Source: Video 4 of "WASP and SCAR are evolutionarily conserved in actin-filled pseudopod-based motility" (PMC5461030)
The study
The authors compare genomes across eukaryotes for two activators of the Arp2/3 complex, WASP and SCAR/WAVE, and ask how they relate to the ways cells move. They test this in human neutrophil-like HL-60 cells and in a little-studied chytrid fungus, Batrachochytrium dendrobatidis (Bd), which has both genes.

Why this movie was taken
Bd zoospores are small (3–5 µm), wall-less cells released from a zoosporangium, and are known to swim with a flagellum. On concanavalin A-coated glass they stick at the site of attachment, so here they were sandwiched between uncoated glass surfaces held about 1 µm apart by glass microspheres. Strain JEL423, no drug or genetic change stated. Unlabelled cells in transmitted light (appears to be differential interference contrast); no fluorescent marker. Three panels, each a separate field: one large at left, two smaller at right. Printed clocks run from 0 to 299 s, about 1 s per frame. Scale bars 10 µm (left and upper right) and 5 µm (lower right). The long thin tail is the flagellum; zoospores may have or lack one.

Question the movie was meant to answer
What do zoospores do when confined without a specific adhesive coating: do their shape, flagellum and position change over time, and if so how?

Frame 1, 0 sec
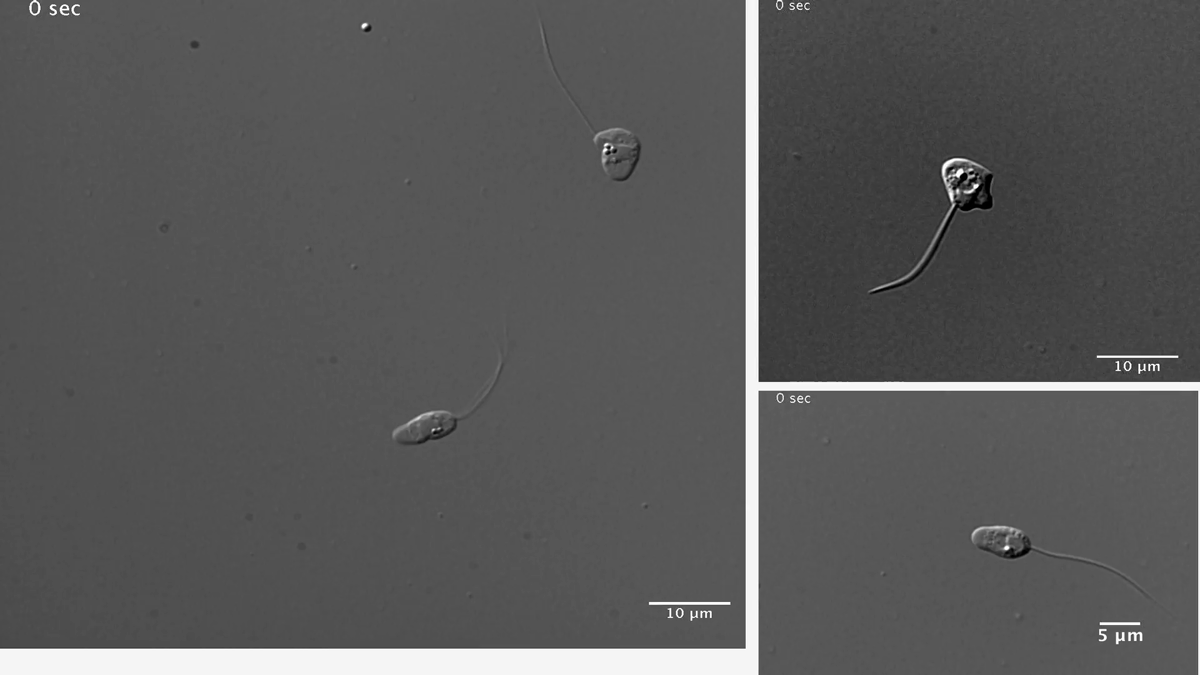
These are four zoospores of the chytrid Bd, the dispersal stage that normally swims with a single posterior flagellum, a microtubule axoneme driven by dynein. They have no cell wall, so their shape depends on the plasma membrane and the cytoskeleton beneath it, and actin can in principle remodel it. Bd carries both WASP and SCAR/WAVE, activators that make the Arp2/3 complex nucleate branched actin, which in other cells pushes out pseudopods. A gap of about 1 µm, with no specific adhesive coating, tests whether a zoospore can use such protrusions to travel when it can neither swim freely nor stick firmly.

At the start all four cells still have a flagellum, 15–20 µm long where it can be followed, and gently curved. Their bodies are 7.5–9 µm long and cover 30–40 µm², beyond the usual 3–5 µm diameter. If the gap is 1 µm, that footprint holds about the volume of a 4 µm sphere, as expected of ordinary zoospores squeezed flat. They are not simple discs, though: two are elongated along the flagellar axis, and the cell at upper right is angular with a lobed edge. In the elongated cell of the large field, refractile granules sit toward the flagellar base while the opposite end is smooth, perhaps an organelle-poor, actin-rich protrusion. A single frame cannot show whether these shapes are active or whether any cell is moving.

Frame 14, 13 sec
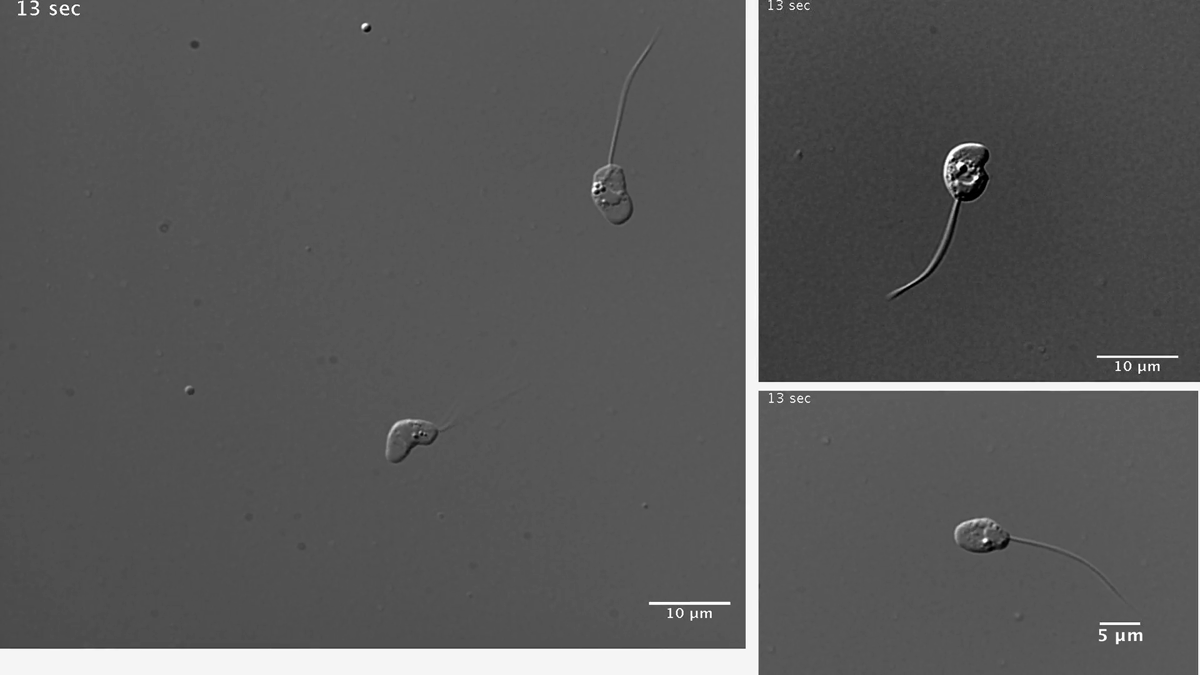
All four zoospores are actively reshaping and moving flagellum-last: smooth lobes push out and are withdrawn or absorbed within seconds, and the bodies follow. The upper cell of the large field travels about 5 µm, roughly 20 µm/min, its flagellum swinging round behind it. The other three shift about 1.5–2.5 µm. This is not simply flow or stage drift, because fixed debris stays put and a loose particle in the large field drifts the opposite way.

In the upper-right cell, a blunt lobe rises opposite the flagellum by 4–9 s, then broadens as the angular side smooths away. The large field's elongated cell instead bends its smooth front into a new direction, with granules still near the flagellar base, supporting the earlier pseudopod guess.

The flagella are not idle. This cell's flagellum shows doubled images from 9 s and blurs to a faint trace at 13 s, as expected of rapid swings within an exposure, and the upper cell's bends sharply at 5 s. A posterior flagellum could add some push, yet the upper-right cell grows its lobe while its flagellum is sharp and still. Arp2/3-branched actin probably drives the lobes; in the related chytrid Spizellomyces, polymerised actin is concentrated in the pseudopods (PMC7213984). Pressure-driven blebs, which resistive surroundings favour in Dictyostelium (PMC5051935), could look similar without an actin marker.

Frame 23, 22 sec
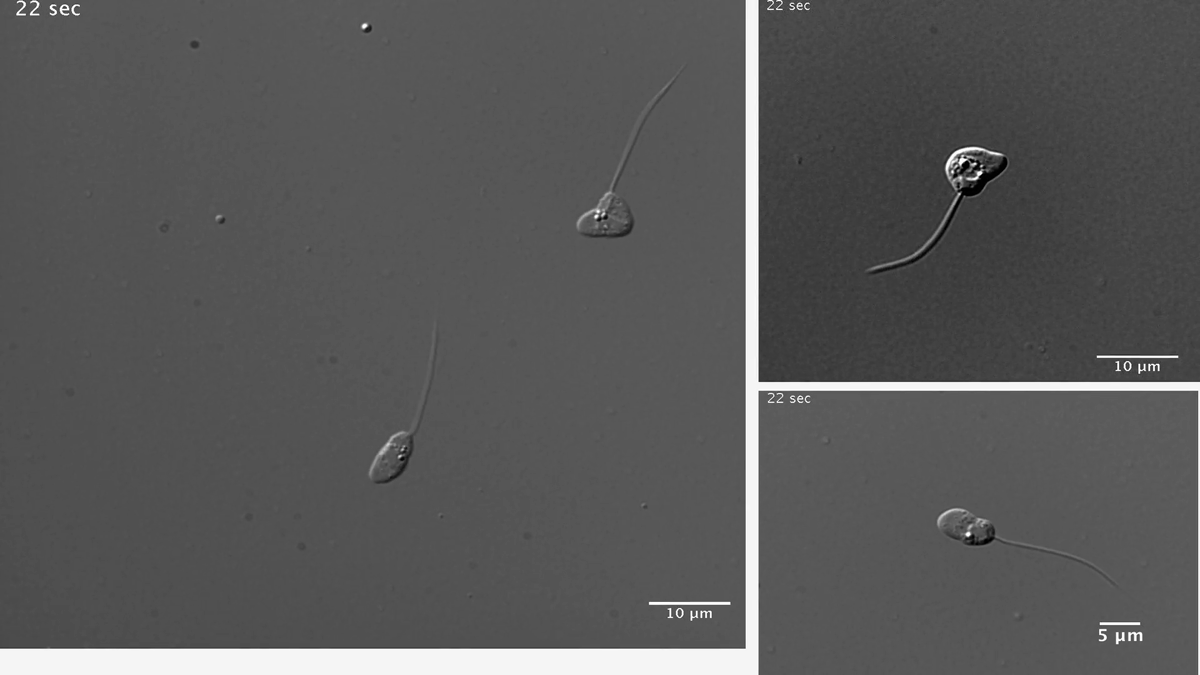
The zoospores turn lobes into steps: a smooth lobe goes out first, then the granule-filled rear and flagellum are drawn after it. In the large field, the bent cell has straightened along its new heading, passing through a waisted shape at 16–19 s as the rear follows. Its flagellum is still doubled until 16 s, then sharp and curved at 17–20 s, so it alternates between beating and pausing. The body moves at about the same speed, near 19 µm/min, with the flagellum beating or paused, so crawling does not depend on the beat.

The cell above brings its flagellar base forward about 4 µm (roughly 25 µm/min), while its front widens sideways by 20–22 s. The lower-right cell extends a narrow lobe that swells within seconds, and its base follows by about 1.5 µm. The upper-right cell mainly turns, pushing a lobe out sideways with little net travel.

The loose particle's steady drift, opposite to the large-field cells, suggests flow that may align their flagella but cannot carry them forward. Friction against both glass surfaces probably supplies grip. The rapid swelling keeps blebbing possible alongside Arp2/3-driven protrusion.

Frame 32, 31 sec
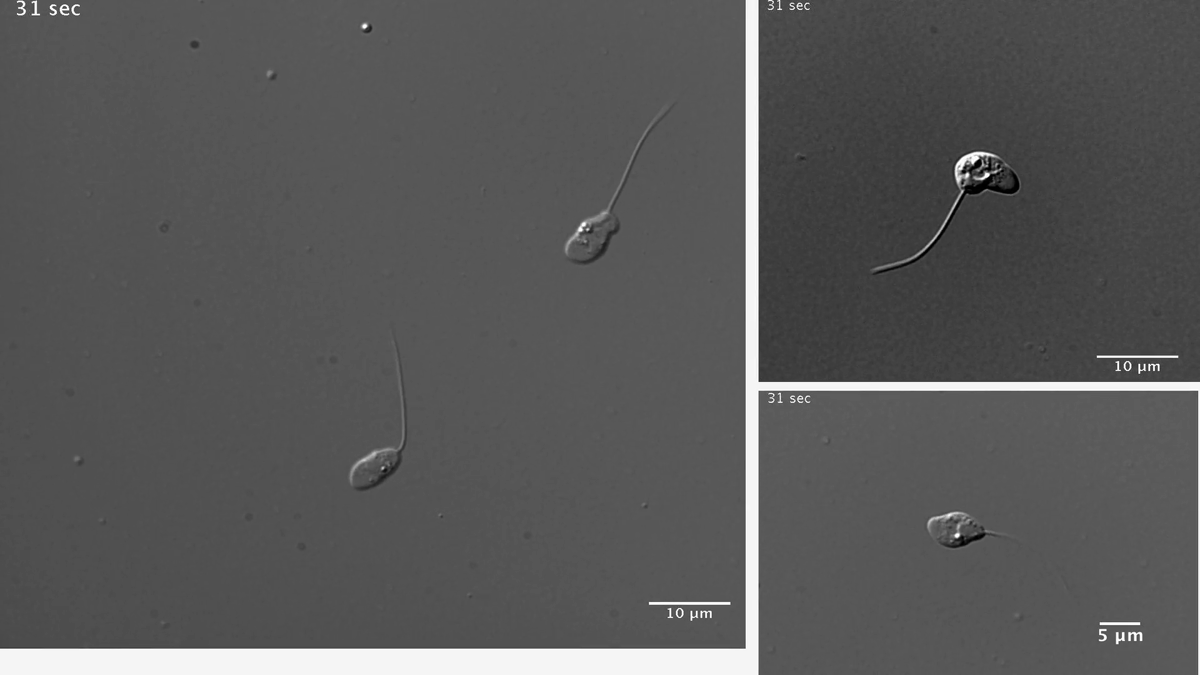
The zoospores are steering by redistributing their protrusive front, probably because shifting actin assembly lets one part of a broad edge outgrow the rest. The upper cell of the large field shows this best: one side of its wide front keeps advancing while the other is absorbed. By 28–31 s its body has become elongated and waisted, and its flagellar base has come forward about 2.5 µm. The cell below turns its front sideways and travels about 2 µm, bending its flagellum sharply at the base. Both still advance against the loose particles' drift, so flow is not carrying them.

In the lower-right cell, the front spreads sideways at 24–26 s, then narrows again as front and base shift about 1.3 µm. Its flagellum is doubled at 26 and 28 s, sharp at 30 s and nearly lost at 31 s, which fits brief swings blurred within an exposure better than a loss of the flagellum.

The upper-right cell bends its pointed lobe round and broadens it, with little travel at the base. This sustained growth over several seconds fits branched actin, though blebbing remains possible.

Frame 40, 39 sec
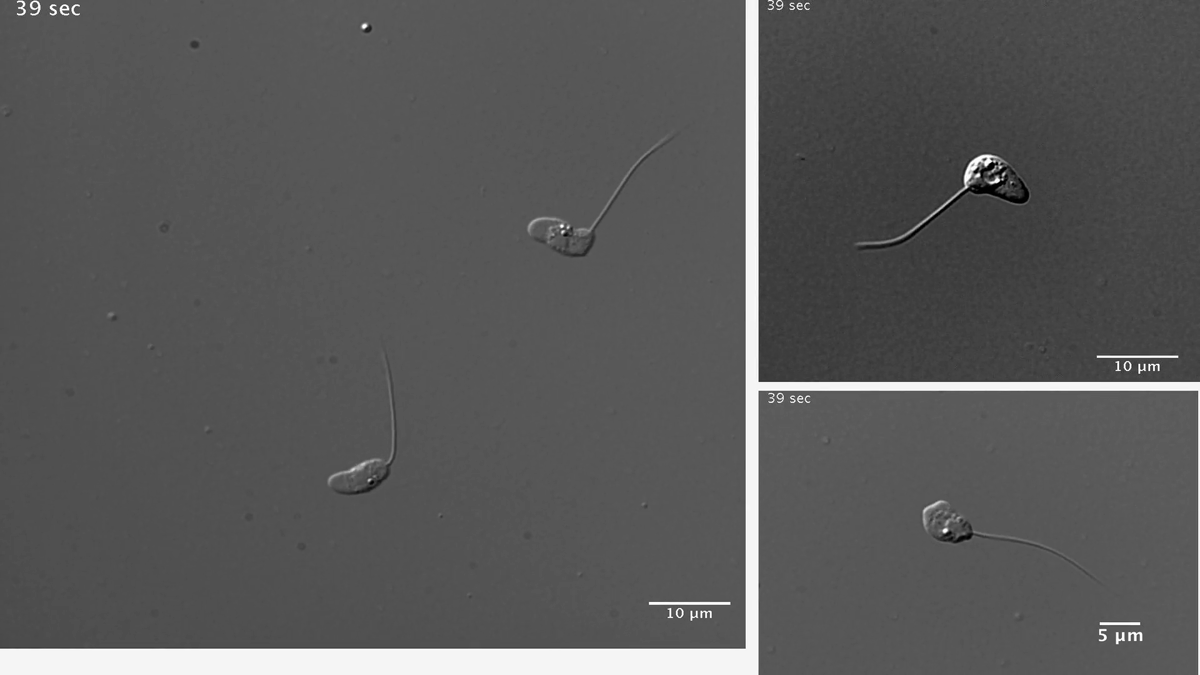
The zoospores keep turning by starting a new front rather than pivoting the old one, most clearly in the upper cell of the large field. By 34–35 s it sends a smooth lobe out from one flank while its former front is reduced to a rounded shoulder; by 39 s that lobe leads. Granules move toward its neck and the flagellar base follows about 3.5 µm, near 25 µm/min, with the flagellum sharp and trailing. Local actin assembly, probably Arp2/3-branched, may set the new direction while the old site loses support.

The cell below holds its heading: front and base both advance about 2–3 µm, a balance of protrusion and rear retraction. The lower-right cell swings its front sideways, broadens it and draws its base forward about 1.5 µm. Its flagellum is visible again, so it was never shed.

The upper-right cell turns about 15° with its flagellum, which keeps much of its curve, so this slow swing looks more like towing than a beat.

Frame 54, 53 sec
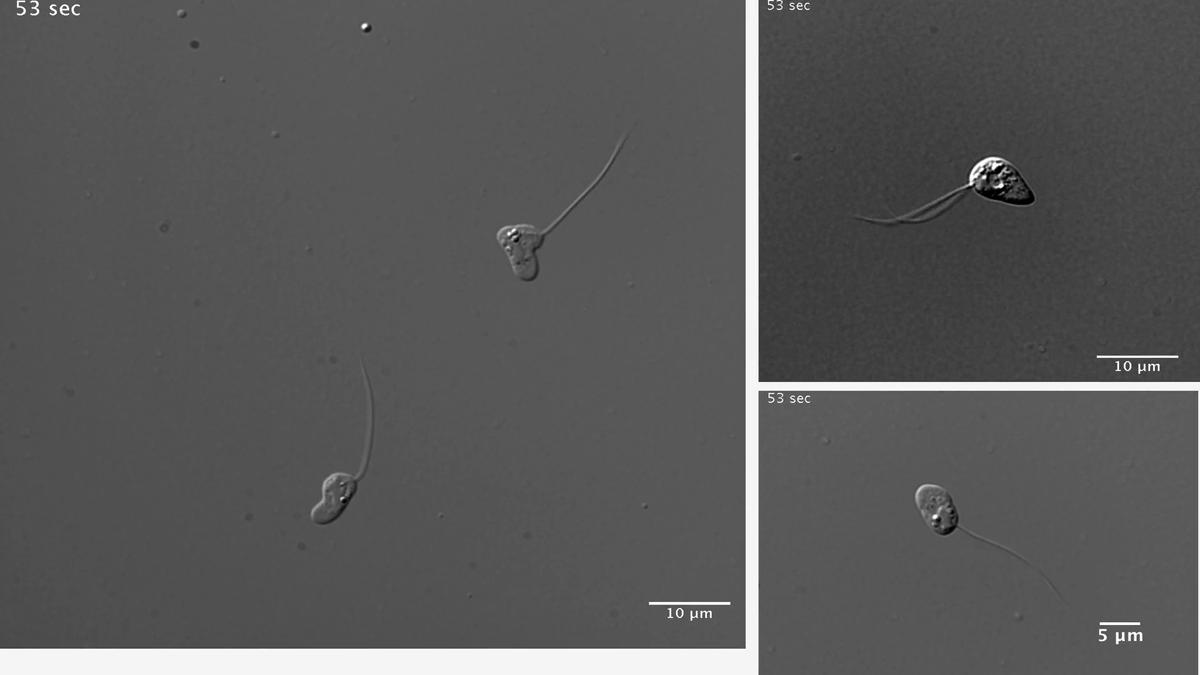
The two large-field zoospores again turn by building a new front on one flank. The lower cell sends out a smooth lobe by 48 s that leads by 51 s, and the upper cell does the same by 51 s, nearly at right angles to its old heading. These lobes reach several micrometres within about 3 s, so pressure-driven blebbing remains as plausible as Arp2/3-branched actin. The old fronts shrink to shoulders, while the flagellar bases still advance about 6 µm (upper) and 4 µm (lower), or 18–25 µm/min.

The lower-right cell swings its lobe round and draws its rear in, becoming a smooth oval after about 2 µm of travel. The upper-right cell keeps its pointed lobe but moves under 1 µm.

Even the upper-right cell's flagellum, until now mostly towed, beats at times: it is blurred at 46 and 50 s and doubled at 53 s, like the lower large-field cell's at 48 s, recording rapid swings within an exposure. The upper-right cell's flagellum moves this way with little travel, so flicking alone does not carry that cell forward.

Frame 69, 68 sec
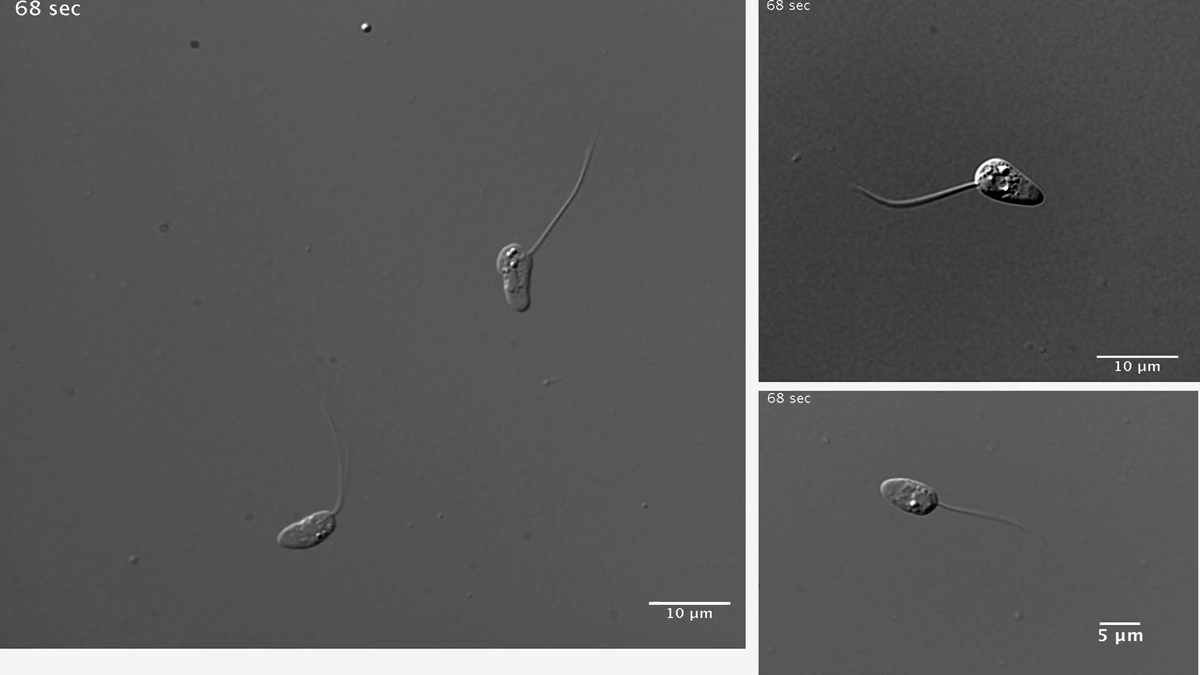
The zoospores complete turns by filling the new lobe with cell contents and then pulling the rear in. The lower-right cell shows the full cycle: its oval body bends by 60 s, a smooth lobe stands off the granular body across a waist at 63 s, and by 66–68 s the lobe has merged into an elongated oval with granules behind. Its flagellar base follows about 3.5 µm. A distinct line across the waist could be cortex left behind by a bleb or just the lobe's edge, so branched actin is not yet proven.

In the large field, the lower cell advances about 5 µm (20 µm/min) while turning. The upper cell keeps its new heading and, as its old shoulder is absorbed, brings its base forward about 3 µm, slower than before.

The upper-right cell grows a blunt bump at its front from 58 s that smooths into the tip, with about 1 µm of travel. Its flagellum still flicks at 58 s, so neither flicking nor lobe growth alone ensures migration; probably grip or rear retraction is lacking.

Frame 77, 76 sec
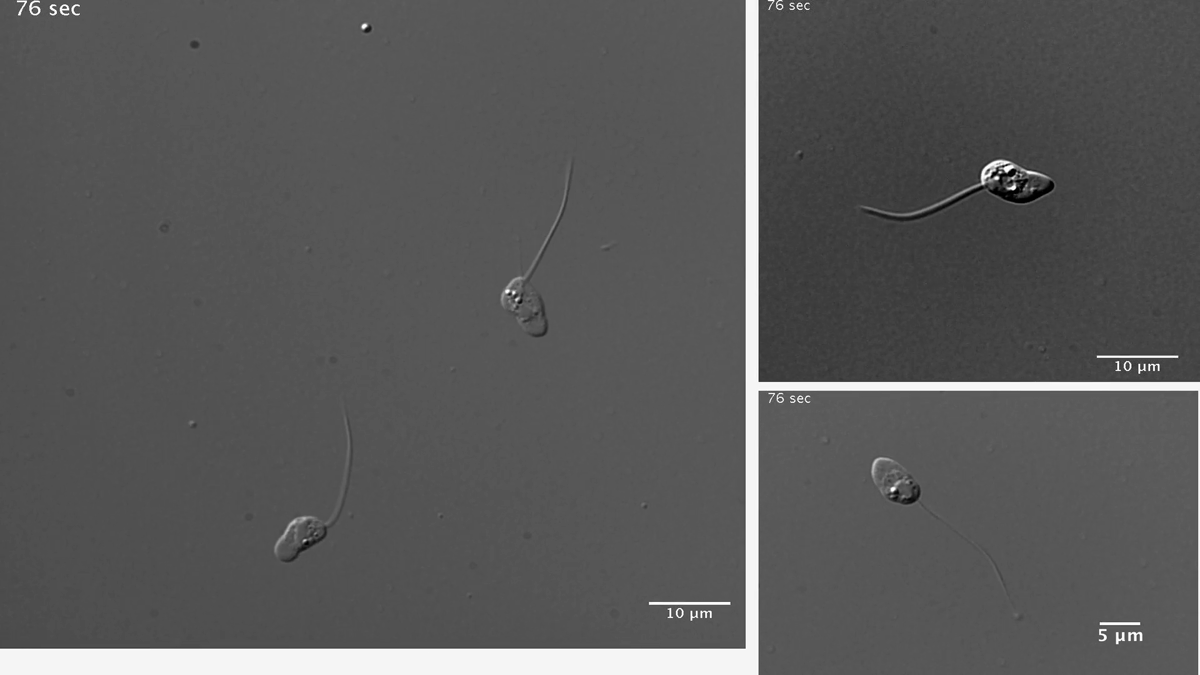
All four zoospores are replacing or redirecting their fronts, and the rear responds after the new lobe forms. In the large field, the upper cell draws its granular rear forward, shortening by 72–73 s as a smooth lobe leaves its front at an angle to the old heading. Its flagellar base advances about 3.5 µm. From about 71 s a faint thread runs from its rear back to a small fixed spot on the glass, perhaps a retraction fibre stuck there. The lower cell's front broadens and turns angular at 71 s before a lobe grows to one side, leaving a waist; its base moves only about 1.5 µm, so protrusion outpaces retraction here.

The lower-right cell squares off at 71 s, then turns about 25° as a smooth oval and travels about 2.5 µm (near 20 µm/min, its fastest so far), its flagellum swinging round behind.

In the upper-right cell, a bump beside the old tip at 71 s sharpens into a pointed lobe by 76 s, while the old tip becomes a shoulder. This gradual, narrowing growth fits local actin assembly, probably Arp2/3-dependent, better than a rounded bleb. Yet its base moves just 1 µm, so steering and travel remain separable.

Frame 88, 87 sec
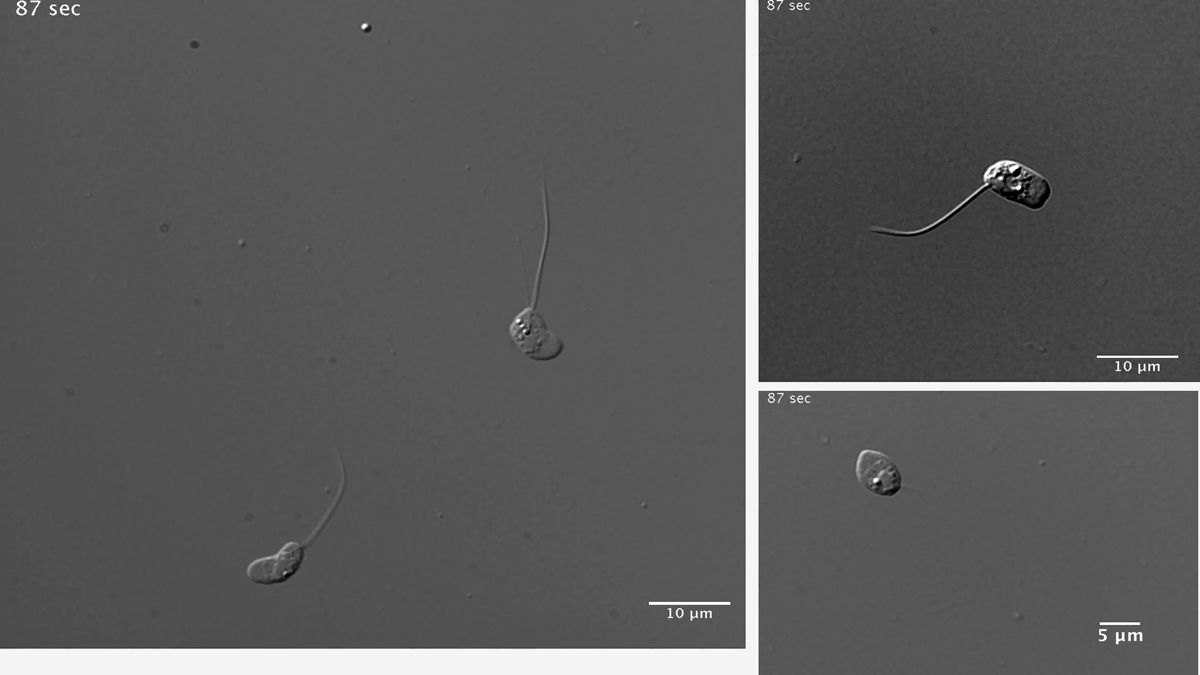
The zoospores keep repeating the cycle of lobe, filling and rear retraction. In the large field, the upper cell loses its waist by 78 s as contents fill the lobe. Its front then spreads broadly while the rear tapers to a neck by 82 s, and one side wins as a new flank lobe by 85–87 s. Its base advances about 3.5 µm. The faint thread from this cell's rear stays attached to the same small fixed spot and lengthens by a similar amount, to roughly 8 µm, as a retraction fibre stuck to the glass would. If it is one, the cell makes some local adhesion even without a coating.

The lower cell swings its front one way by 80 s and back by 85–87 s, yet its base moves about 4 µm (23 µm/min).

The lower-right cell's flagellum hooks sharply at 77 and 80 s, reopens within 1–2 s and bends again at 86 s, stronger evidence of active, probably dynein-driven beating. It is nearly invisible at 87 s, most likely blurred by such a swing. The body advances about 2 µm.

The upper-right cell's pointed lobe becomes a broad, blunt front, but its base barely moves.

